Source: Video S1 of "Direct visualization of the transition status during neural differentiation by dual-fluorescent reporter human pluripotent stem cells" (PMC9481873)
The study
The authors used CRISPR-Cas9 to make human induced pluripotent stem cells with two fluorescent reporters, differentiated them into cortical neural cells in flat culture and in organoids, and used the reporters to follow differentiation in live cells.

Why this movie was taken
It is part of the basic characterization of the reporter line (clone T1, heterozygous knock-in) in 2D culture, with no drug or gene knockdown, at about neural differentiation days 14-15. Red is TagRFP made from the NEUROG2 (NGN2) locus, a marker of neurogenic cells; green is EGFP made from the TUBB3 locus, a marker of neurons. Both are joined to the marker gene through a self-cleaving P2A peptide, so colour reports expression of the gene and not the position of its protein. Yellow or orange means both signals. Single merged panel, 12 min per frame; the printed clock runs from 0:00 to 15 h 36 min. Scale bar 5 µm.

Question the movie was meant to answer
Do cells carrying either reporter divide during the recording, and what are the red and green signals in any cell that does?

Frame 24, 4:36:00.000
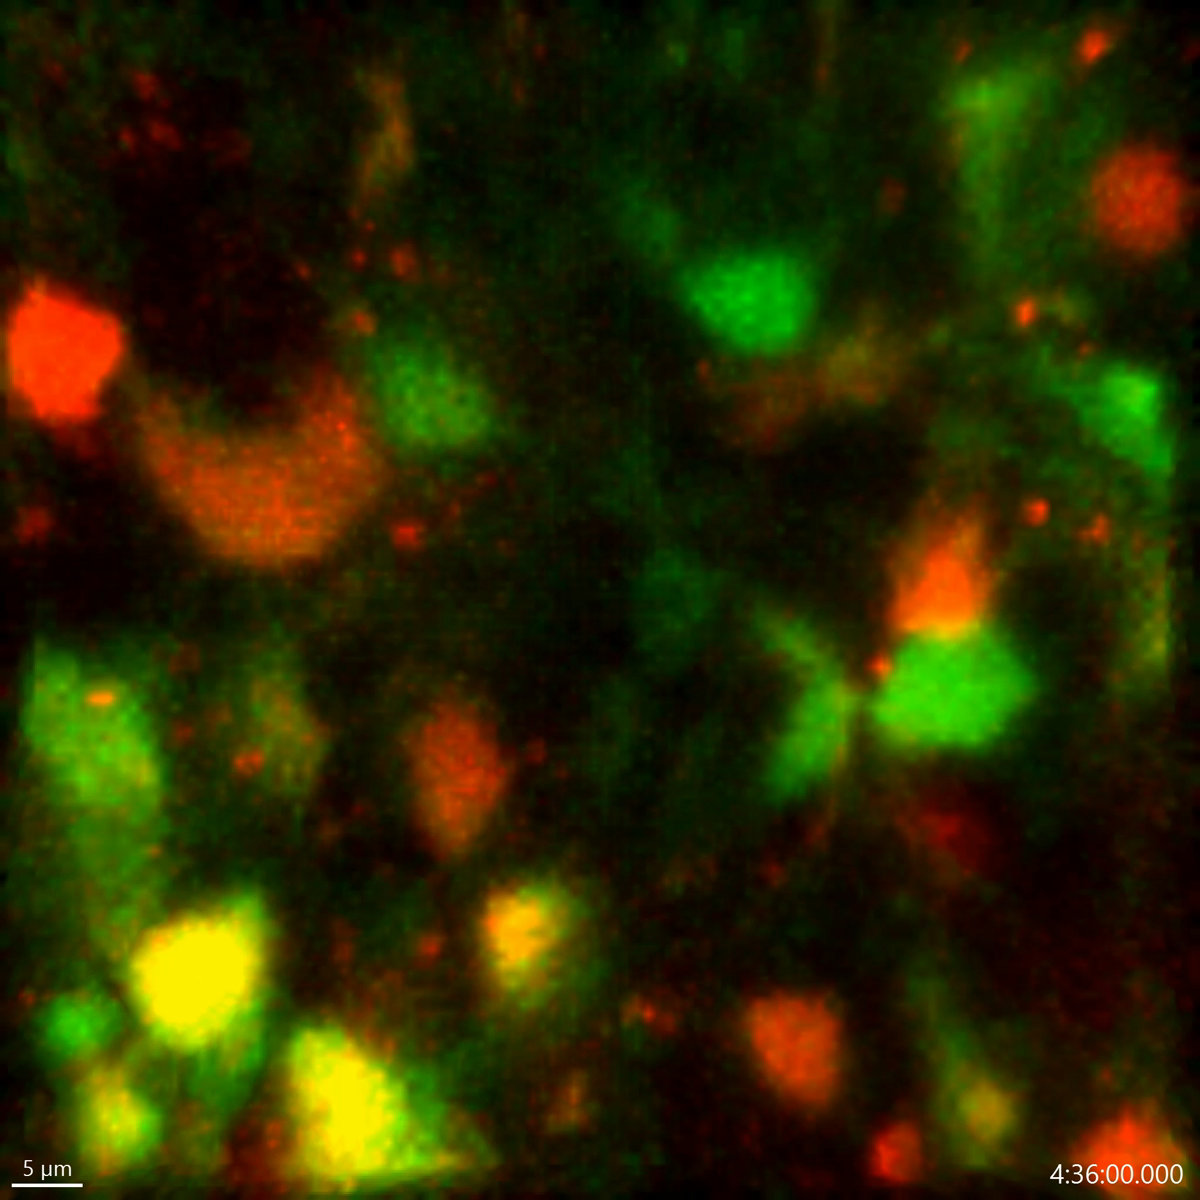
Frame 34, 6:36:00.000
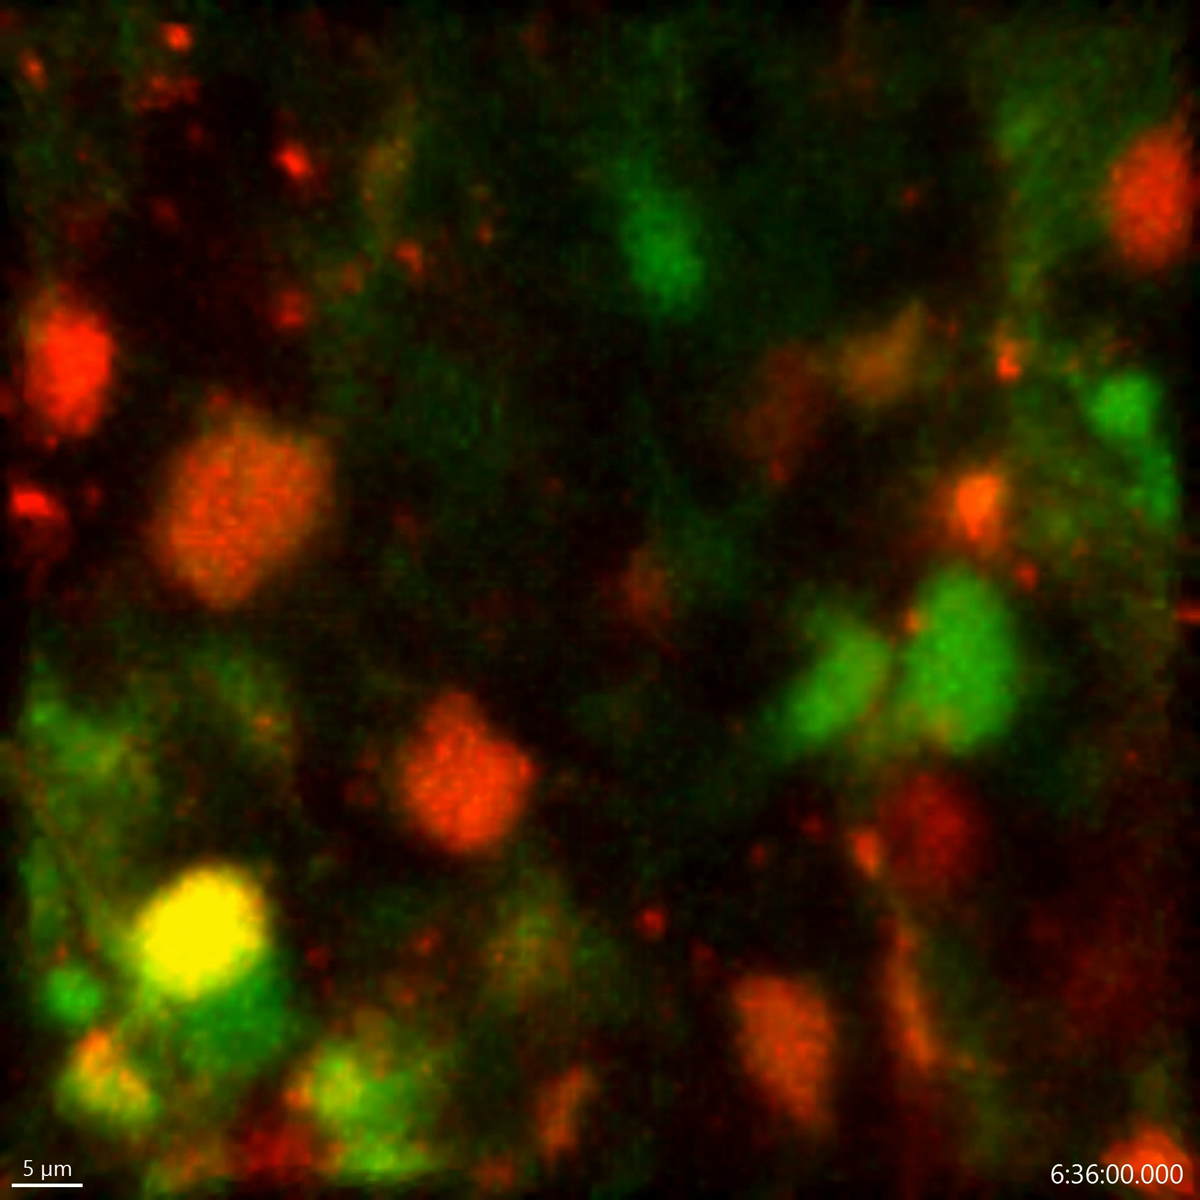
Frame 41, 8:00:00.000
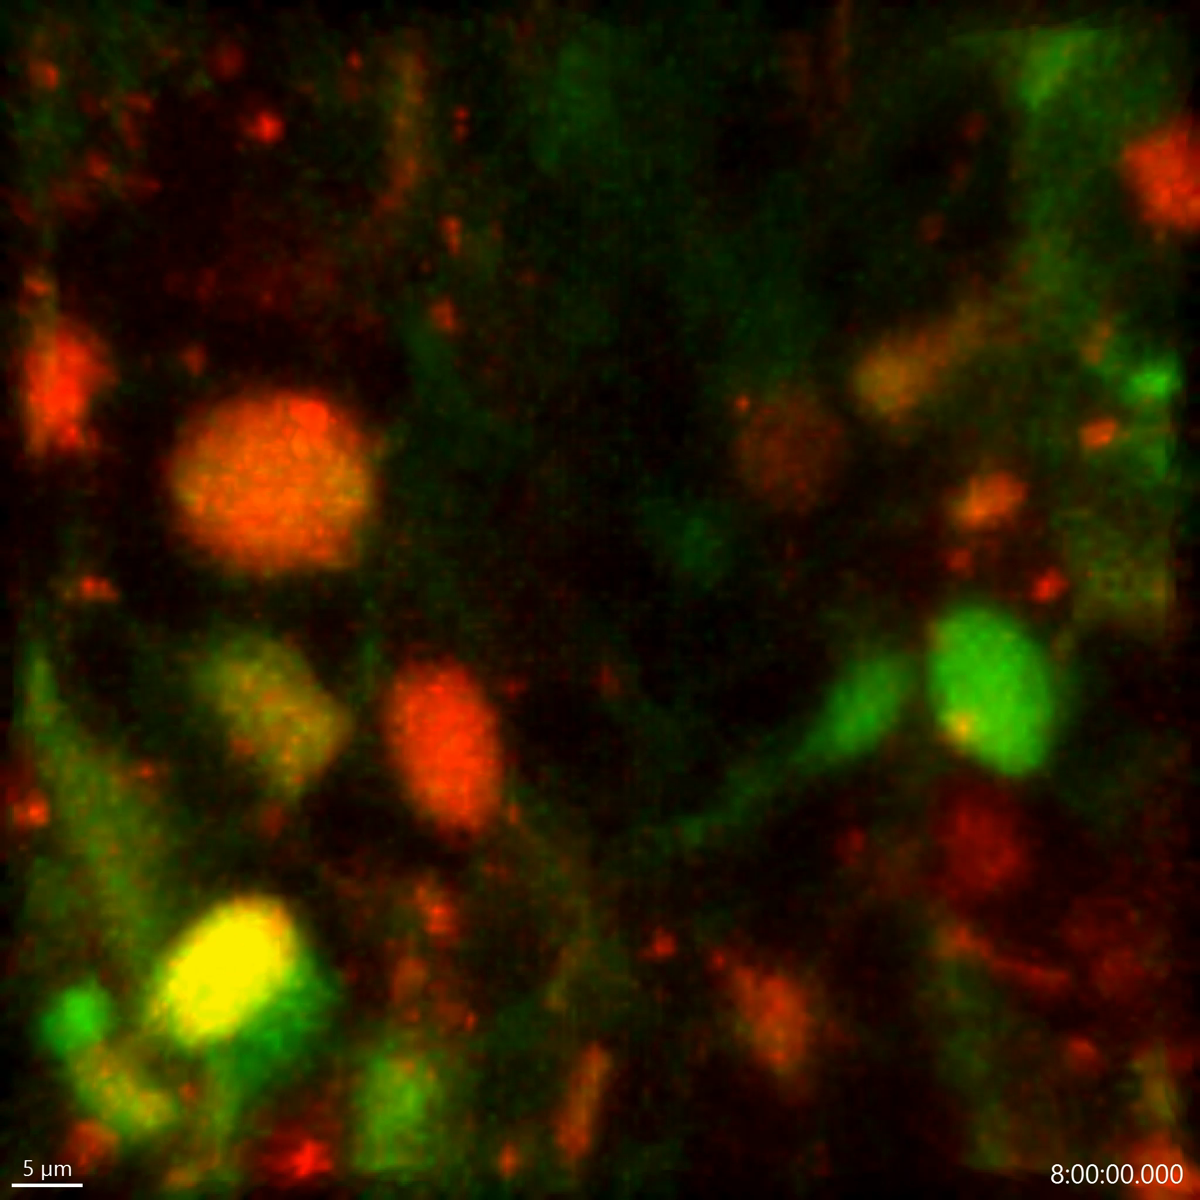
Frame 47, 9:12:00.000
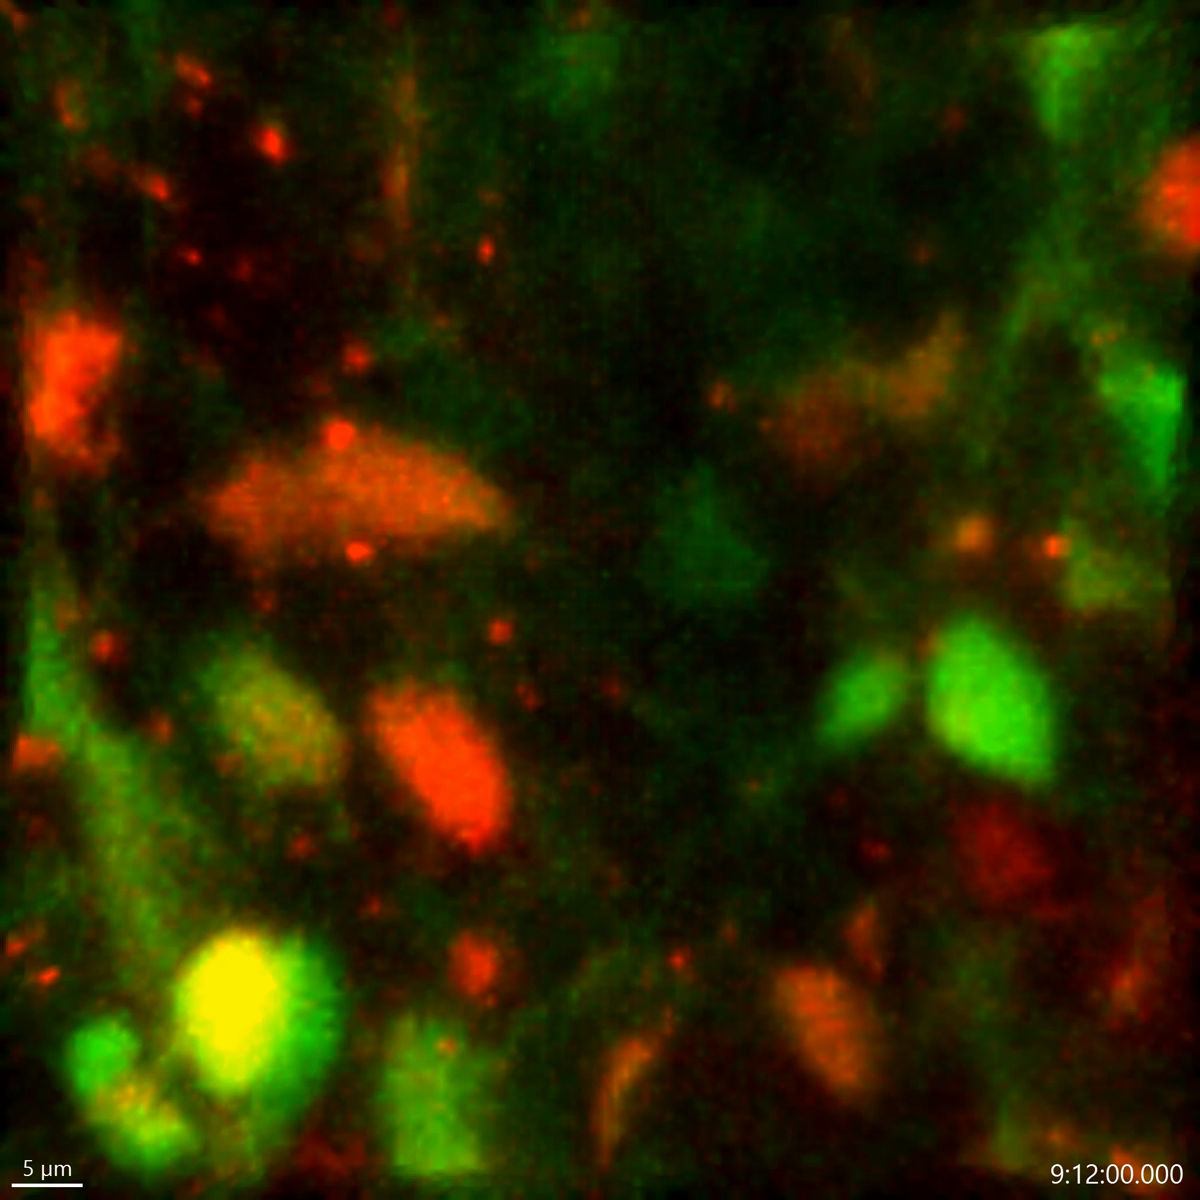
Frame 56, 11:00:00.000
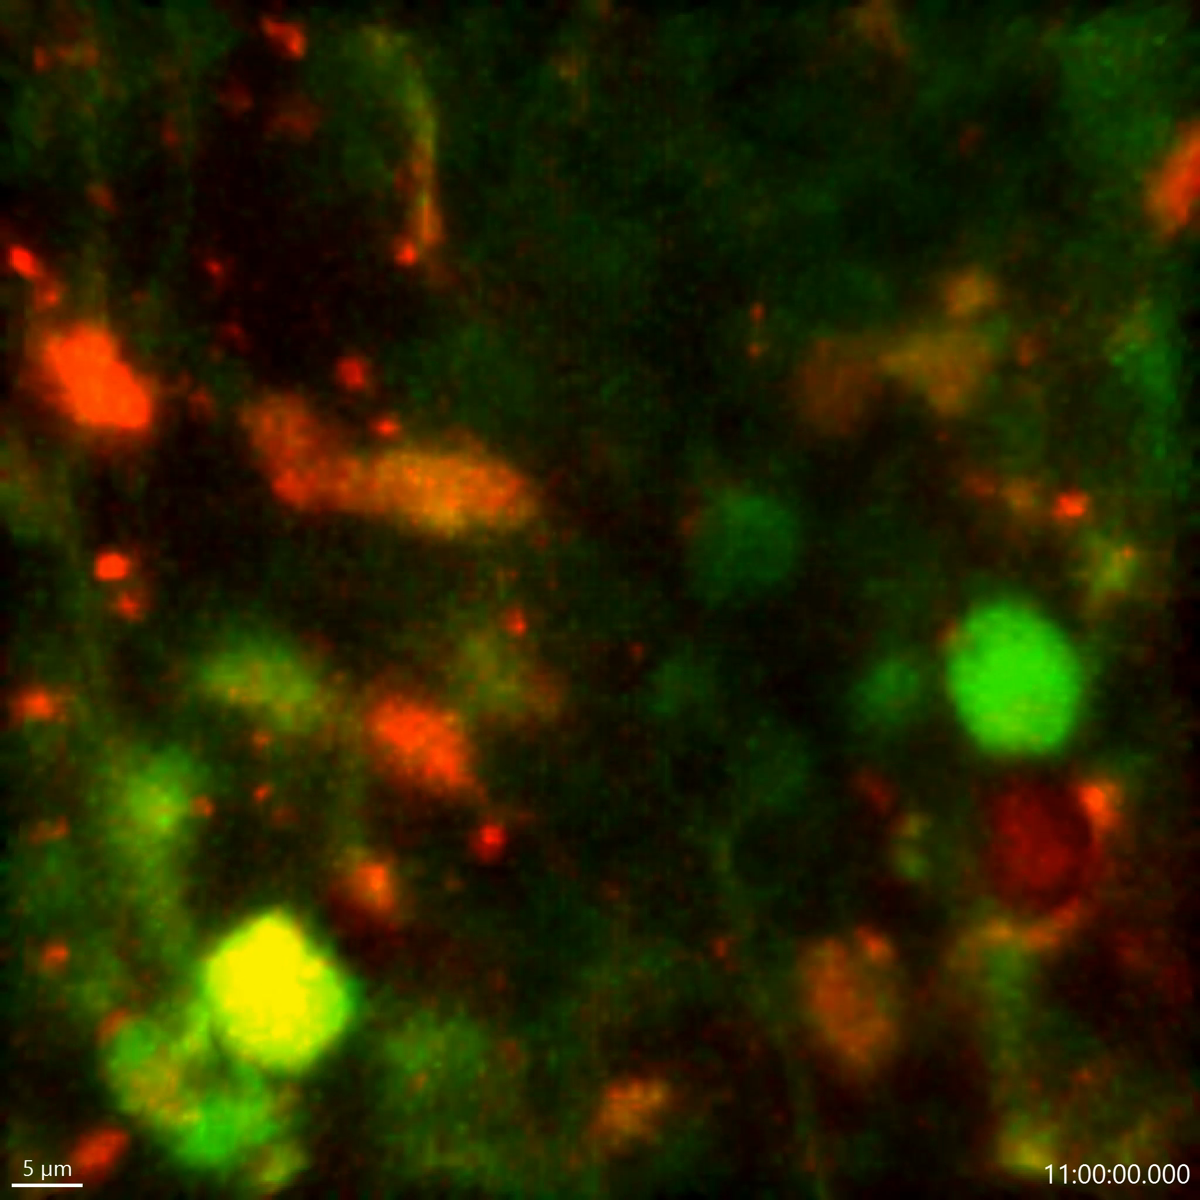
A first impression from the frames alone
A NEUROG2-reporter cell already carrying weak TUBB3 reporter rounds and divides. Seen: the cell retracts an arm, becomes round by about 7:36, stays round at 8:00, and is two similar-sized bodies by 8:12-8:24. Both carry strong TagRFP and weaker EGFP, close to the mother's mixture. A neighbour with brighter TagRFP shows less EGFP, so simple channel leakage is an inadequate explanation. Known: TUBB3 is usually read as a postmitotic neuronal marker and NEUROG2 favours cell-cycle exit. Inference: both loci had been active before mitosis, so onset of the TUBB3 reporter does not strictly mark exit. The reporters persist, so transcription during mitosis is not shown.

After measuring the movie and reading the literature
Dividing red-reporter progenitor carries faint green neuron reporter
One human progenitor cell with a red "about to make neurons" reporter divides in two while also showing a faint green neuron-reporter signal, which is the same cell and event the authors show and measure in their Figure 1D.

One cell of one dividing cell found in this movie supports the observation, and no control in the files proves that its green light is EGFP.

What is seen. A red-reporter cell draws in its arms after 7:24, is round from 7:36 to 8:00, and is two near-equal round bodies at 8:12, which then flatten side by side. A shape search of frames 25-75 finds only this cell as a large round red object. Its green is 0.27-0.33 of its red from 5:12 to 7:24, reaches 0.35 when round, and is 0.30 and 0.31 in the new daughters. So the green was present more than two hours before rounding and was shared out. Against a green-only neuron it is about 27-30% before rounding and about 40% at the peak, in display values. The peak comes with a rise in red, so thickness is the simplest cause (inference).

What speaks against. Among seven other reddish cells, five have a lower green/red ratio than the mother and two a higher one; one of the five nearly equals her (0.24 against 0.26). The claim that a redder neighbour is less green holds in 10 of 14 frames. If the left-edge red cell's 0.14 were all leakage, about half of the mother's green could be leakage. A dark-red cell near 0, and the right-edge cell at 0.03-0.08 with local background, make leakage unlikely as the whole answer. Single-colour controls, a DNA label and protein staining are untested here.

Where it stands. This is the event the movie was published to show. Video S1 belongs to Figure 1D, which shows what matches this cell, with the same neighbours and reference neuron, in separate colours and three hours before and after. It plots EGFP in four dividing cells, and the text reports a faint EGFP signal during mitosis. Figures 1F and 2D also show small double-positive shares among KI67+ and BrdU+ cells.

The added inference, that TUBB3 reporter onset does not strictly mark cell-cycle exit, is reasonable but rests on the green being EGFP. It is also old: in mouse cortex Tubb3-driven GFP appeared as early as 12 minutes after basal-progenitor division, and those authors inferred onset before mitosis (PMC2398773).

The other movie shows no division in any of its 69 frames, so repetition is untestable there. Verdict: real, correctly described, already in the source paper, and expected.

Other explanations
(1) Red-to-green leakage or autofluorescence as the main source. For: no controls; lower neighbour at 0.20 and bottom cell at 0.24 are close to the mother's 0.26; green rises with red at rounding. Against: the dark-red cell is about 0 and the left- and right-edge red cells 0.14-0.17 (0.03-0.08 at the right edge with local background), and a fixed leakage fraction cannot exceed the lowest of these. The dark-red object may be a different or dying cell, so it is a weak control alone. About 0.2.
(2) Two separate cells entering one focal plane. For: single displayed plane, focal changes early. Against: rounding, split into near-equal adjacent bodies, mirrored flattening, same colours. About 0.02.
(3) Out-of-focus green from fibres. For: green haze. Against: green fills exactly the round cell and then both daughters. About 0.03.
(4) New EGFP made at mitosis. For: G/R 0.27 to 0.35, and a 0 h peak in Figure 1D(d). Against: red also rises (144 to 170) as the cell thickens; ratio falls back to 0.26-0.31 in the daughters; time is only 36 min. About 0.05.

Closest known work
PMC9481873 (source, opened by keyword passages and figures): same cell, same observation, 4 cells plotted; nothing is left as new in the observation. Nearest independent paper: PMC2398773 (Attardo 2008, mouse; opened by keyword passages): Tubb3-driven GFP appeared in basal-progenitor daughters 45 min on average and as early as 12 min after mitosis, from which the authors infer onset before mitosis. Same inference; differs in species, slice tissue, and that their GFP was reported in daughters. What is left over is only a direct view of pre-mitotic signal in human cells, and Figure 1D(d) already plots that. PMC2951355 (opened by keyword passages): human intermediate progenitors dividing symmetrically in culture; no TUBB3 reporter in the passages read. PMC11098750 (abstract only): live division modes of human basal radial glia.

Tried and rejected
Focal-plane coincidence: rejected by shape and colour continuity. Leakage: seven comparison objects tracked; not excluded as a part, unlikely as the whole. Went against the reading: 2 of 7 comparison cells have higher G/R, bottom cell 0.24 is nearly equal, neighbour claim fails in 4 of 14 frames. Not used: pixel correlation of red and green in the mother (-0.05 to 0.73); minimum green per red-intensity bin, which rises with red but mixes cell types. Second division: none by shape in frames 25-75; earlier frames only by eye. Daughter fate: not followed, they overlap.

